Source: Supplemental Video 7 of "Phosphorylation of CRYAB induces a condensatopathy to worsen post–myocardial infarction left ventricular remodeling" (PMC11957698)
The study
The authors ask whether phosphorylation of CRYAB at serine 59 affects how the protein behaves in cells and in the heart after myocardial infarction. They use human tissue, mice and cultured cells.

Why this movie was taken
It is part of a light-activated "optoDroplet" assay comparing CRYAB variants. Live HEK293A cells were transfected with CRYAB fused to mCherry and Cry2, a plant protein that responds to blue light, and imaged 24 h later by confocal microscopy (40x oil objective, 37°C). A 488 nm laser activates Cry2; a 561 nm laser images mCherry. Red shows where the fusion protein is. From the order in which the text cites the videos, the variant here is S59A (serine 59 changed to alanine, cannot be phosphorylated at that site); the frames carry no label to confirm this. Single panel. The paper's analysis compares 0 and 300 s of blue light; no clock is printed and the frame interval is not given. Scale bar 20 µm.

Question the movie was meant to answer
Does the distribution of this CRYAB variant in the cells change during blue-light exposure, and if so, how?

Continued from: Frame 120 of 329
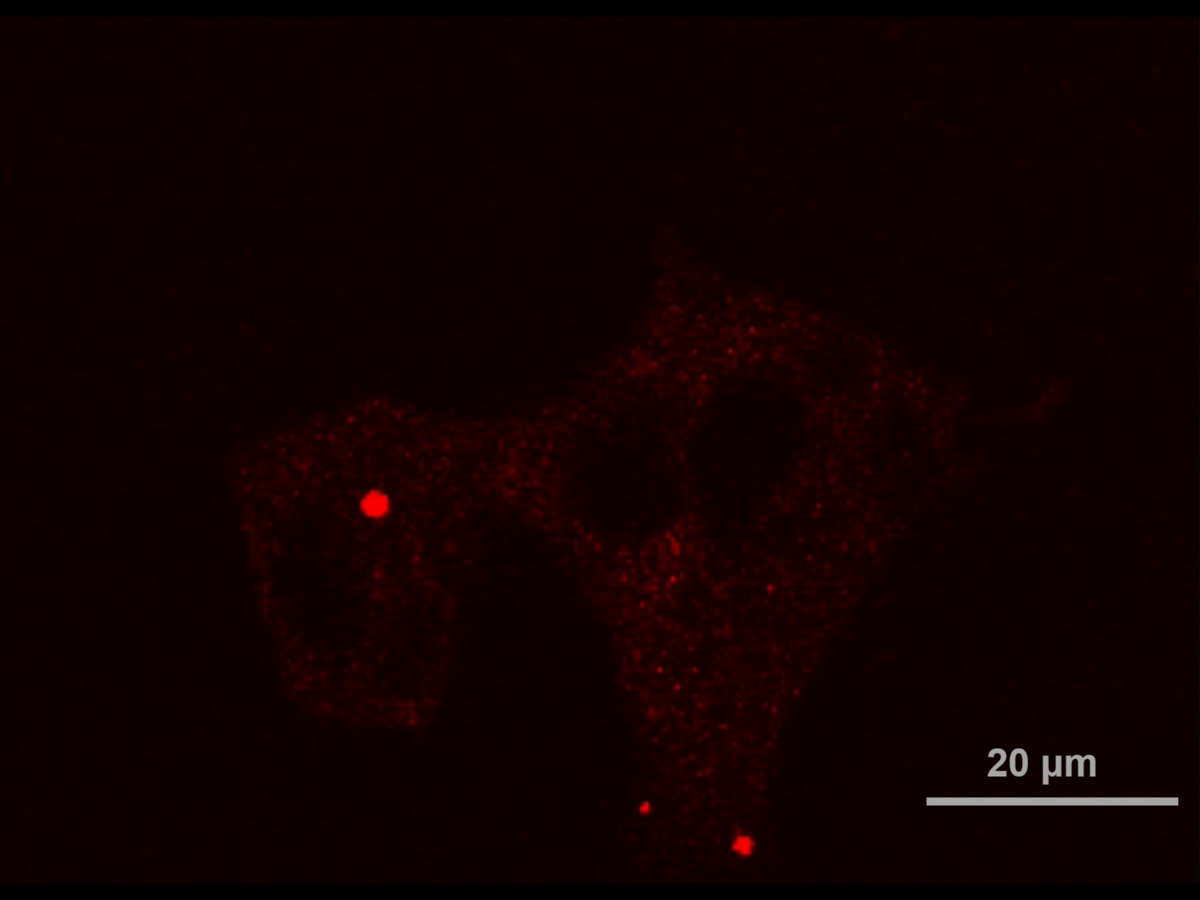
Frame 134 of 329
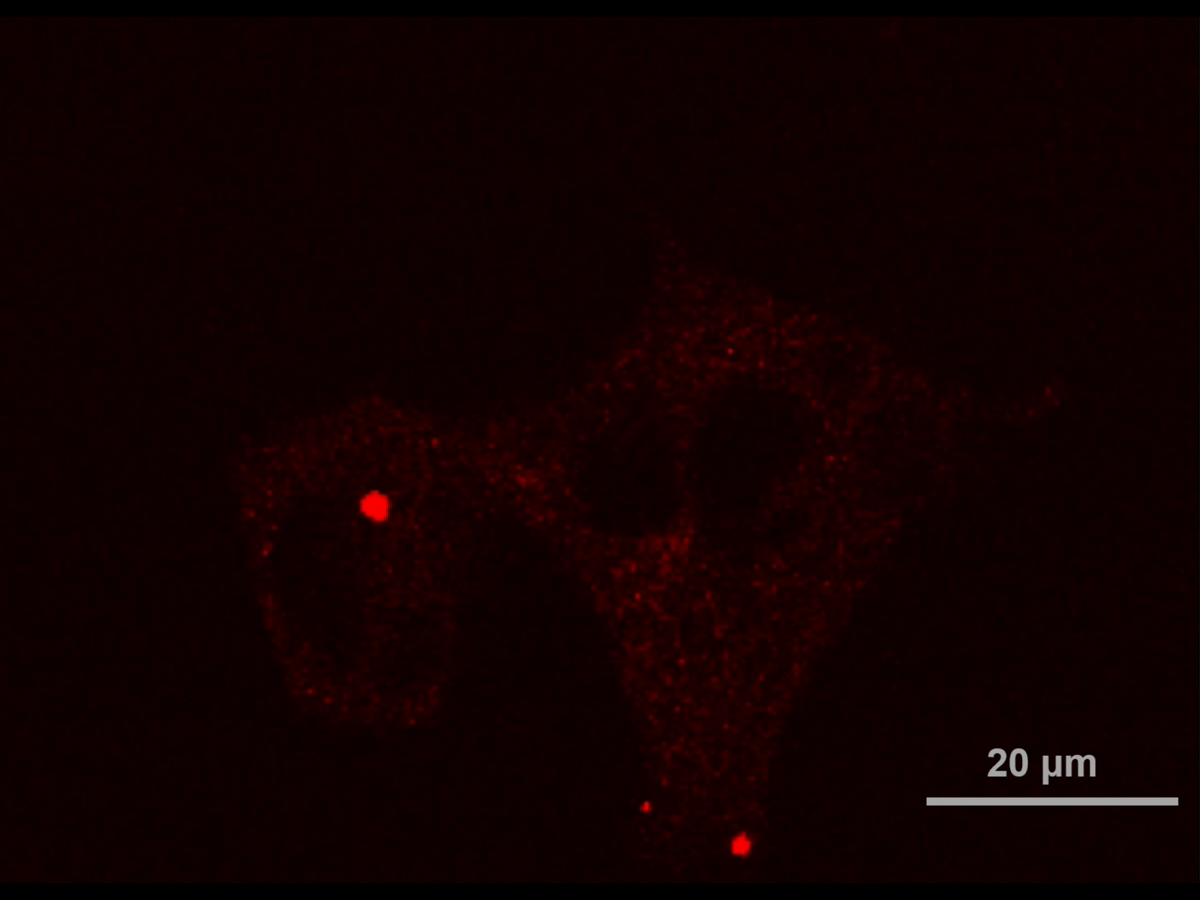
The CRYAB fusion stays denser beside the presumed nuclei of the larger mass, and this zone has now lasted through two more distinct images. It follows the lower nuclear border and the cleft between the two nuclei, while its individual grains still rearrange. That supports a standing juxtanuclear enrichment, or simply thicker cytoplasm there, over growing condensates: Cry2-driven assembly should leave bodies that hold together and brighten, and none has appeared. A second denser patch shows where the bridge joins the larger mass, but its grains are equally unstable.

The left cell's old body becomes slightly larger and more angular in the newest image. It could be taking up CRYAB or changing shape, but the cell's presumed nucleus also looks larger and darker, so a focus shift may explain it. No other body fuses with it, and the two at the narrow end show no growth. Most of the fusion remains dispersed.

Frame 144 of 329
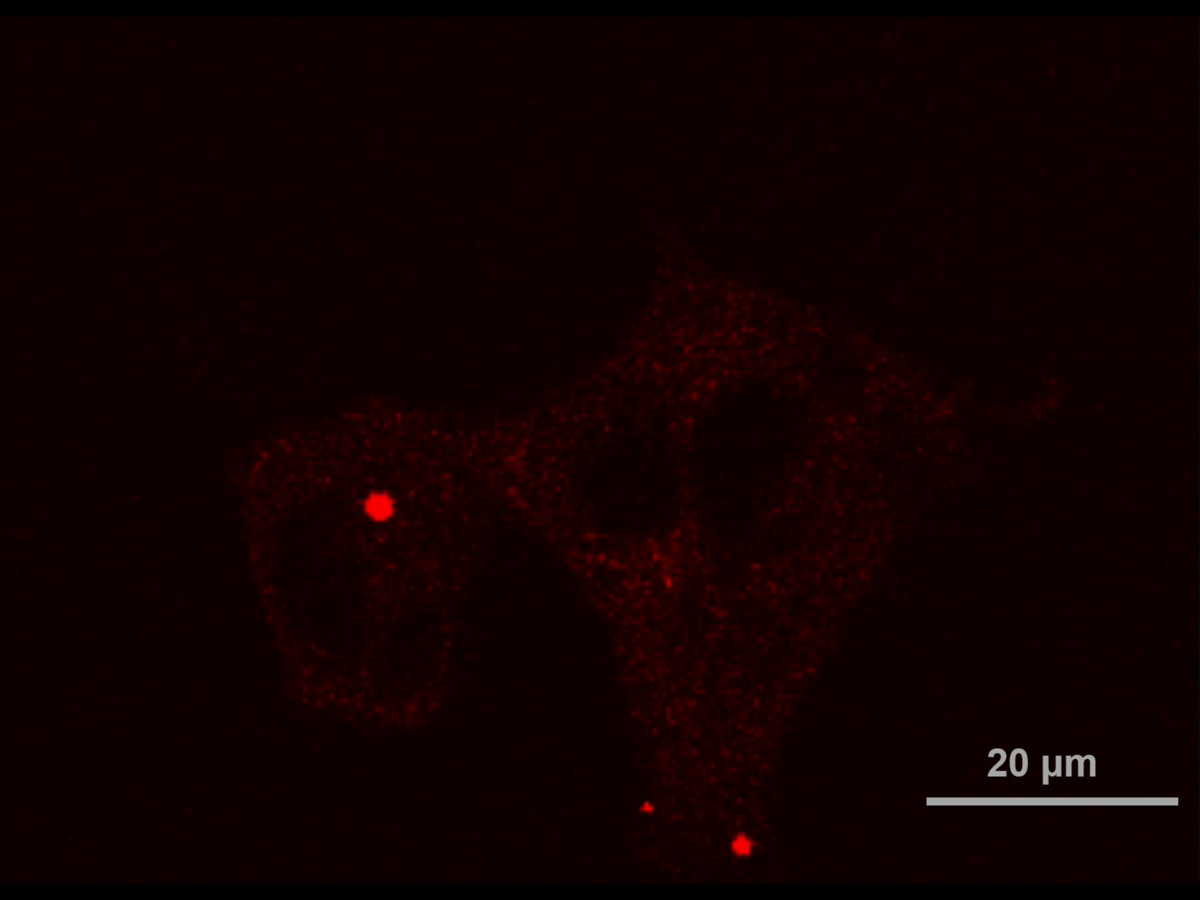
The CRYAB fusion keeps its denser zone beside the presumed nuclei of the larger mass through two more distinct images. In the latest, the signal is more concentrated just under the cleft between them, with an elongated grain about 1 µm long as its brightest point. This could be Cry2-clustered CRYAB gathering into a larger assembly, but the grain appears in only one distinct image, and earlier grains here did not last. A patch near the upper edge of the same mass came and went, and the one at the bridge has become more diffuse, so local brightening still looks transient.

The left cell's old body is compact and rounded again after about 0.4 µm of drift, so its angular outline in my last note was probably focus or noise rather than remodelling. It is no more than marginally larger, and the two bodies at the narrow end stay separate and unchanged. Most CRYAB remains dispersed, with no clear depletion.

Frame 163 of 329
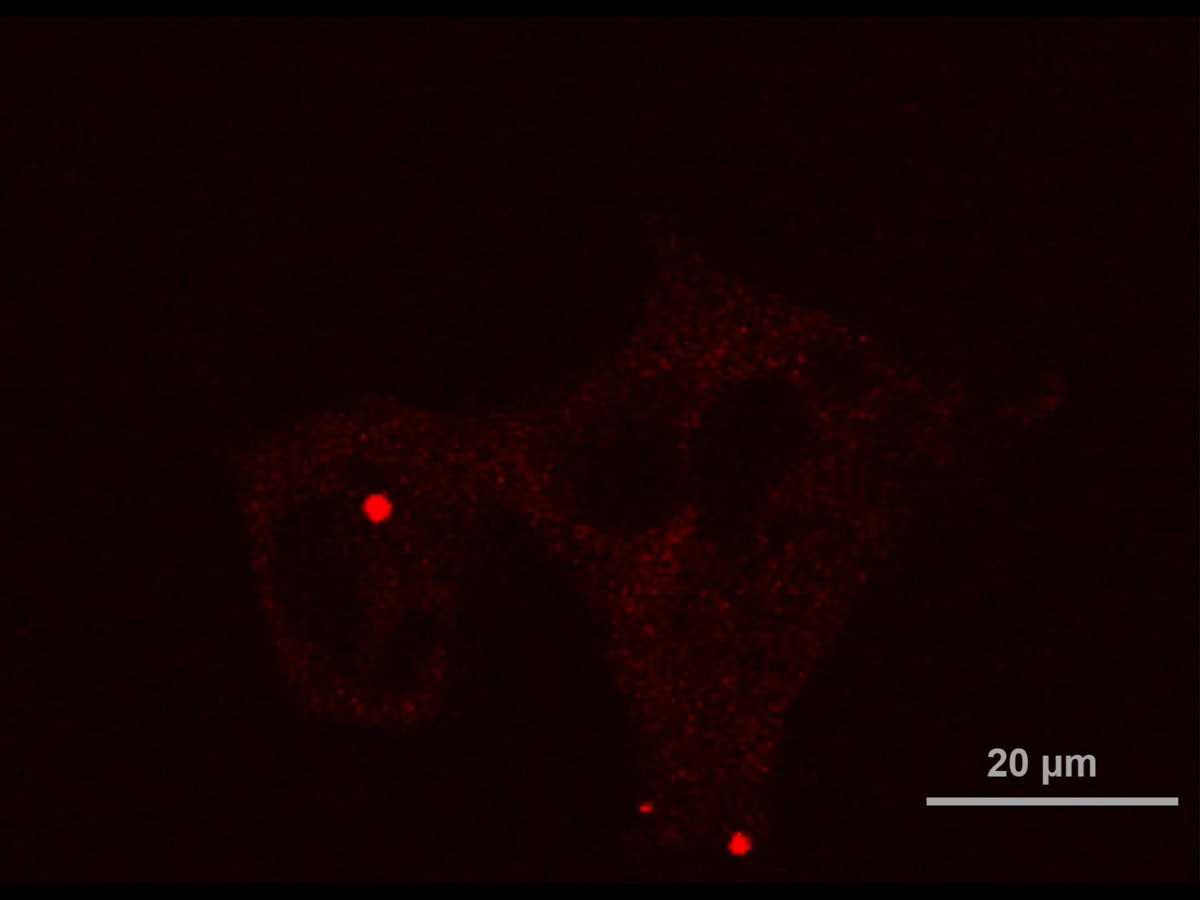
The CRYAB fusion still has not built a lasting new condensate. The elongated grain under the cleft between the presumed nuclei, last note's best candidate, breaks into scattered specks and is gone within a few distinct images, so I drop it. The denser juxtanuclear zone outlasts it, ending as a finer-grained band running up into the cleft. Stable location with unstable grains fits dispersed protein in thicker or nucleus-free cytoplasm better than a growing assembly, though small exchanging Cry2 clusters remain possible.

The movie is now at its midpoint. If it covers the 300 s of the analysis evenly, that is about 150 s of light. In other cells wild-type Cry2 alone forms no visible cytosolic clusters over 500 s of blue-light pulses (PMC5601944), so visible droplets depend on what the fused partner adds; this variant's contacts, at this low expression, have so far not added enough.

The three old bodies stay separate and of similar size, drifting only about 0.3 µm or less, with no visible drain on the dispersed pool.

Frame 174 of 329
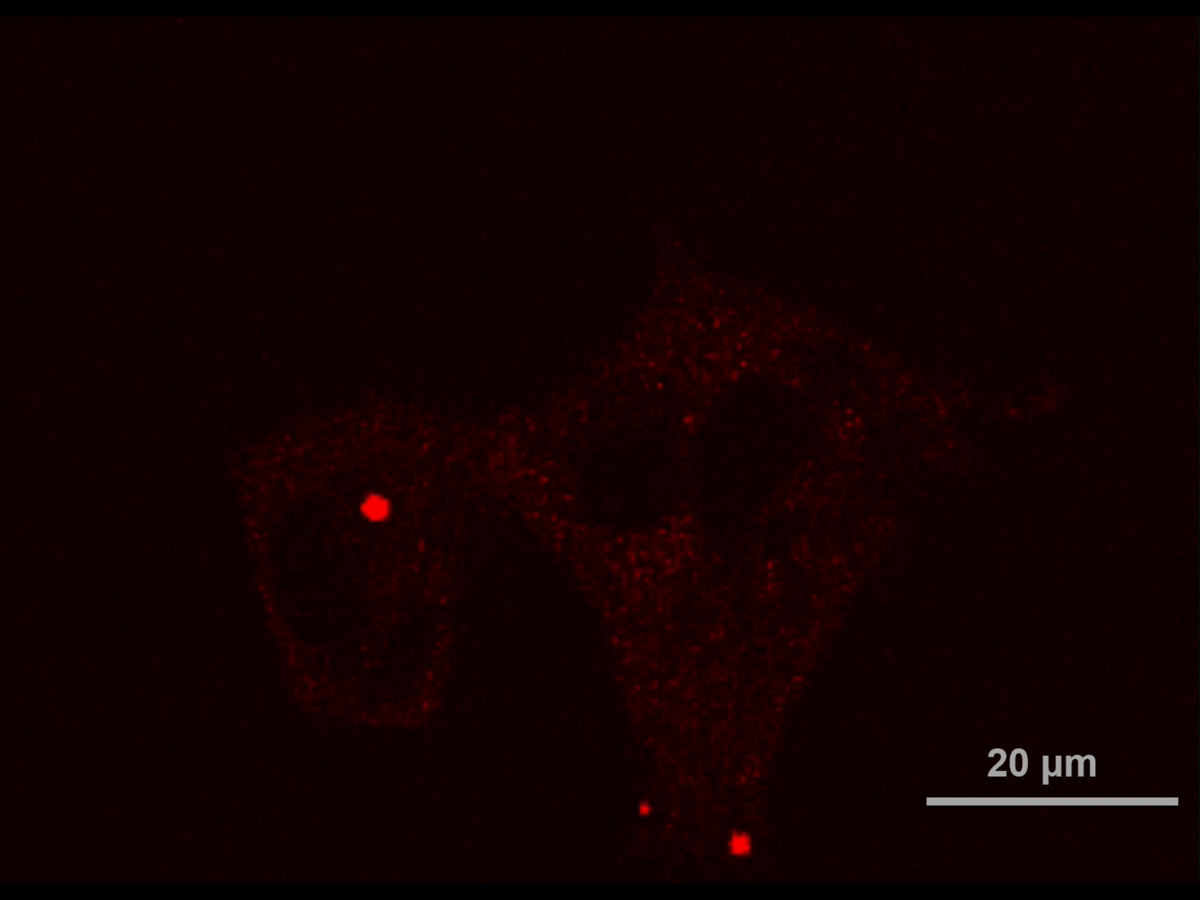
The CRYAB fusion remains dispersed, and this interval adds no lasting condensate. It contains only about two new distinct images, so the evidence is thin. A point that appears in the central cytoplasm in the first is absent from the second. The second shows a new bright grain in the thin strand between the presumed nuclei and others beside the far nucleus, each supported by that one image.

The denser zone below the nuclei persists, now as a broader grainy area under the nearer nucleus rather than a band reaching up into the cleft. Its location is holding while its grains and outline rearrange, which still fits thicker cytoplasm, or small exchanging clusters, better than stable assemblies that grow.

The left cell's upper outer corner extends by less than 0.5 µm, comparable to its earlier fluctuations. The three old bodies stay separate and similar in size; their slightly changed outlines are too small to show uptake of CRYAB or liquid-like relaxation.

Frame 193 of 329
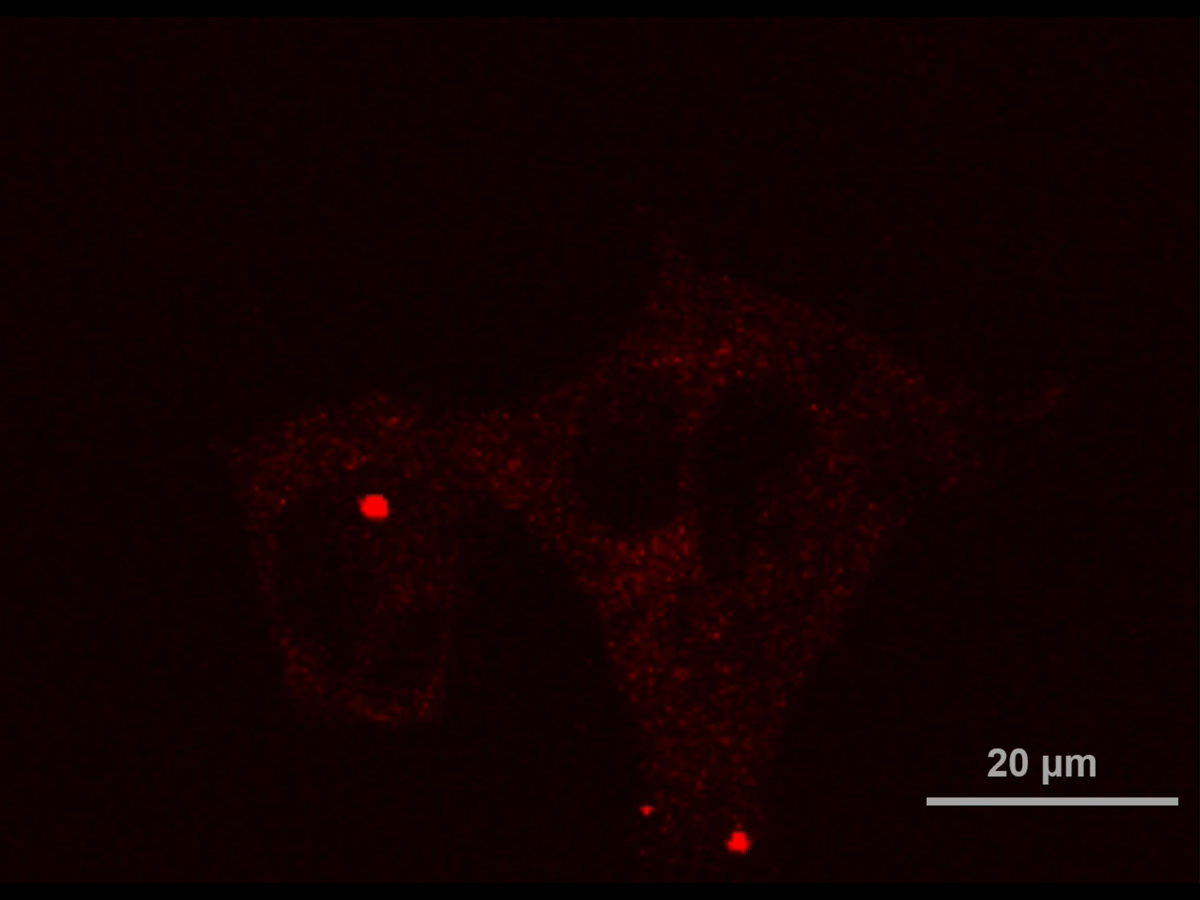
The CRYAB fusion still forms no lasting condensate, but its denser zone below the nearer presumed nucleus of the larger mass becomes more pronounced again. It rises from about 1.5 to about twice the signal of the cytoplasm further down the cell, the strongest so far, and stays raised in the last image. Its bright grains meanwhile move from the nuclear border to the cell's inner edge and back into a broad area. A second band of grainy signal shows above the cleft between the nuclei in the latest images, where the standing faint points lie. Signal on both sides of sharper, darker nuclei fits cytoplasm packed around them, seen at a slightly different focus; many small exchanging Cry2 clusters could look similar, but none matures into a body.

In the left cell, a second, smaller dark area beside the presumed nucleus becomes easier to see. It was faintly present from the early images, so it is not newly formed; it could be a vacuole or a nuclear lobe excluding the fusion.

The old bodies stay separate. The small one at the narrow end looks dimmer, more likely from focus than dissolution, since the larger ones barely change.

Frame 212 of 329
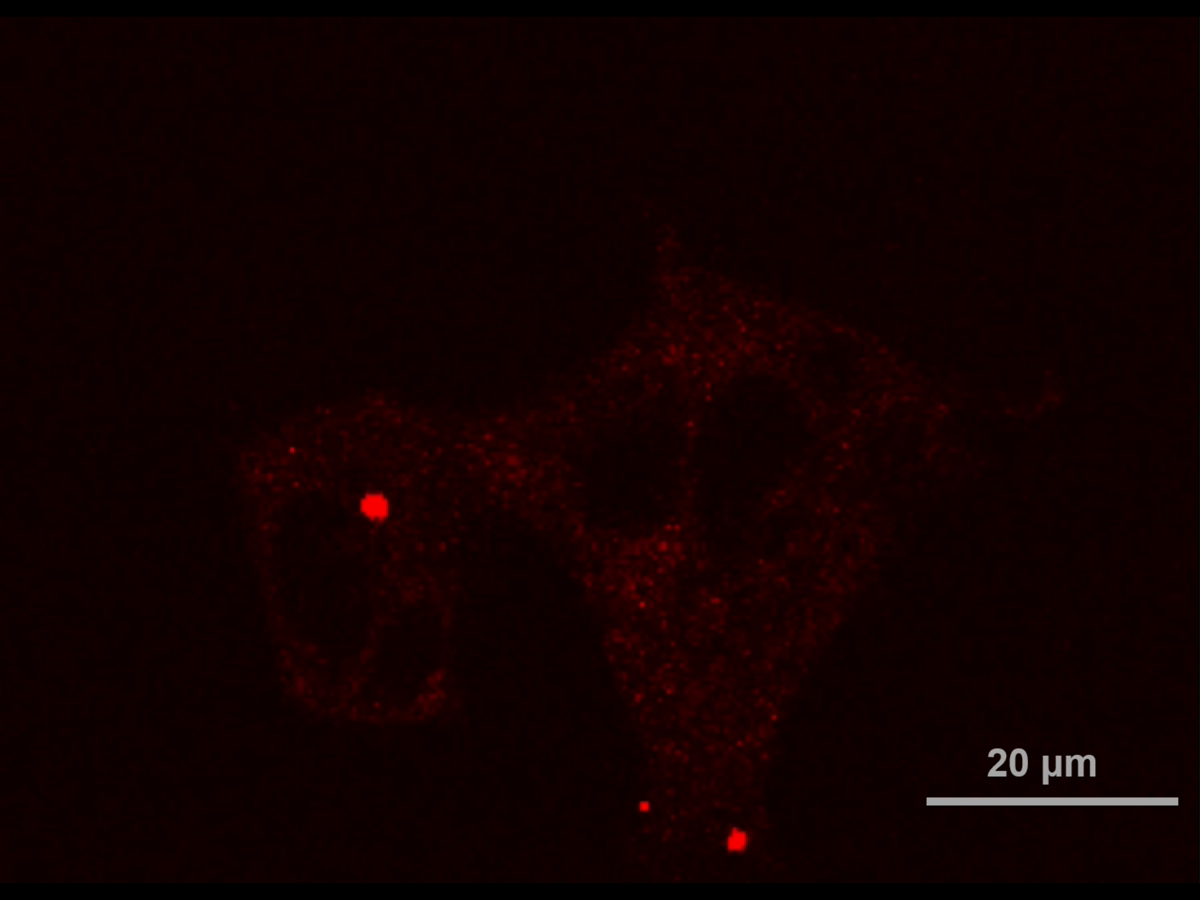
The CRYAB fusion gathers briefly at the left cell's lower inner corner, then loosens again without maturing into a condensate. A cluster of bright grains about 2 µm across appears there in one distinct image and is gone in the next, although the corner stays slightly brighter than its surroundings in the last two. A light-seeded assembly held by CRYAB's own contacts should persist under continued light, so this looks more like a membrane fold or ruffle thickening the cytoplasm, or a passing vesicle. A short-lived loose cluster remains possible.

The left cell's second dark area holds its place through this interval, with a thin cytoplasmic strand now clearer between it and the presumed nucleus. It is therefore a real compartment excluding the fusion, perhaps a vacuole or nuclear lobe.

In the larger mass, the juxtanuclear zone persists while its grains rearrange. The three old bodies remain separate and similar in size, and most CRYAB is still dispersed.

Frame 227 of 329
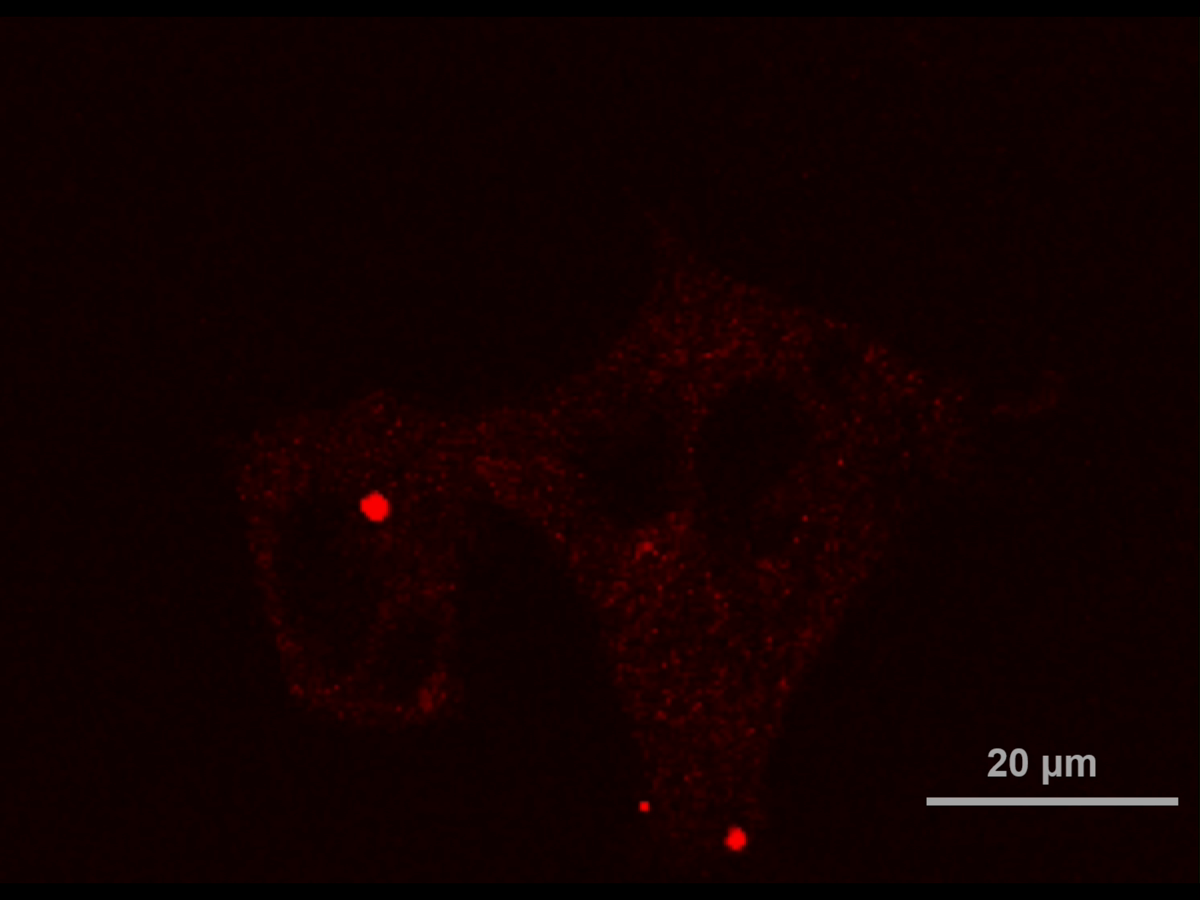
The CRYAB fusion now shows two candidate local concentrations, both much dimmer than the old bodies. At the left cell's lower inner corner, the enrichment lasts through two new distinct images, at nearly twice the signal of the opposite corner, and ends as a more compact oval about 1-1.5 µm long. The location persists even though its grains change. It could be a loose assembly seeded by clustered Cry2, but a membrane fold or vesicle-rich pocket at the cell edge would also stay in place. Under the nearer presumed nucleus of the larger mass, diffuse signal gives way to a tight cluster of grains about 1-2 µm across, seen in only the newest distinct image; earlier ones here dissolved.

In that image, the larger mass also ends in a sharply outlined wedge at the bridge, suggesting that the left cell is a separate, touching neighbour rather than continuous cytoplasm. The old bodies neither fuse nor clearly grow, and most CRYAB remains dispersed.

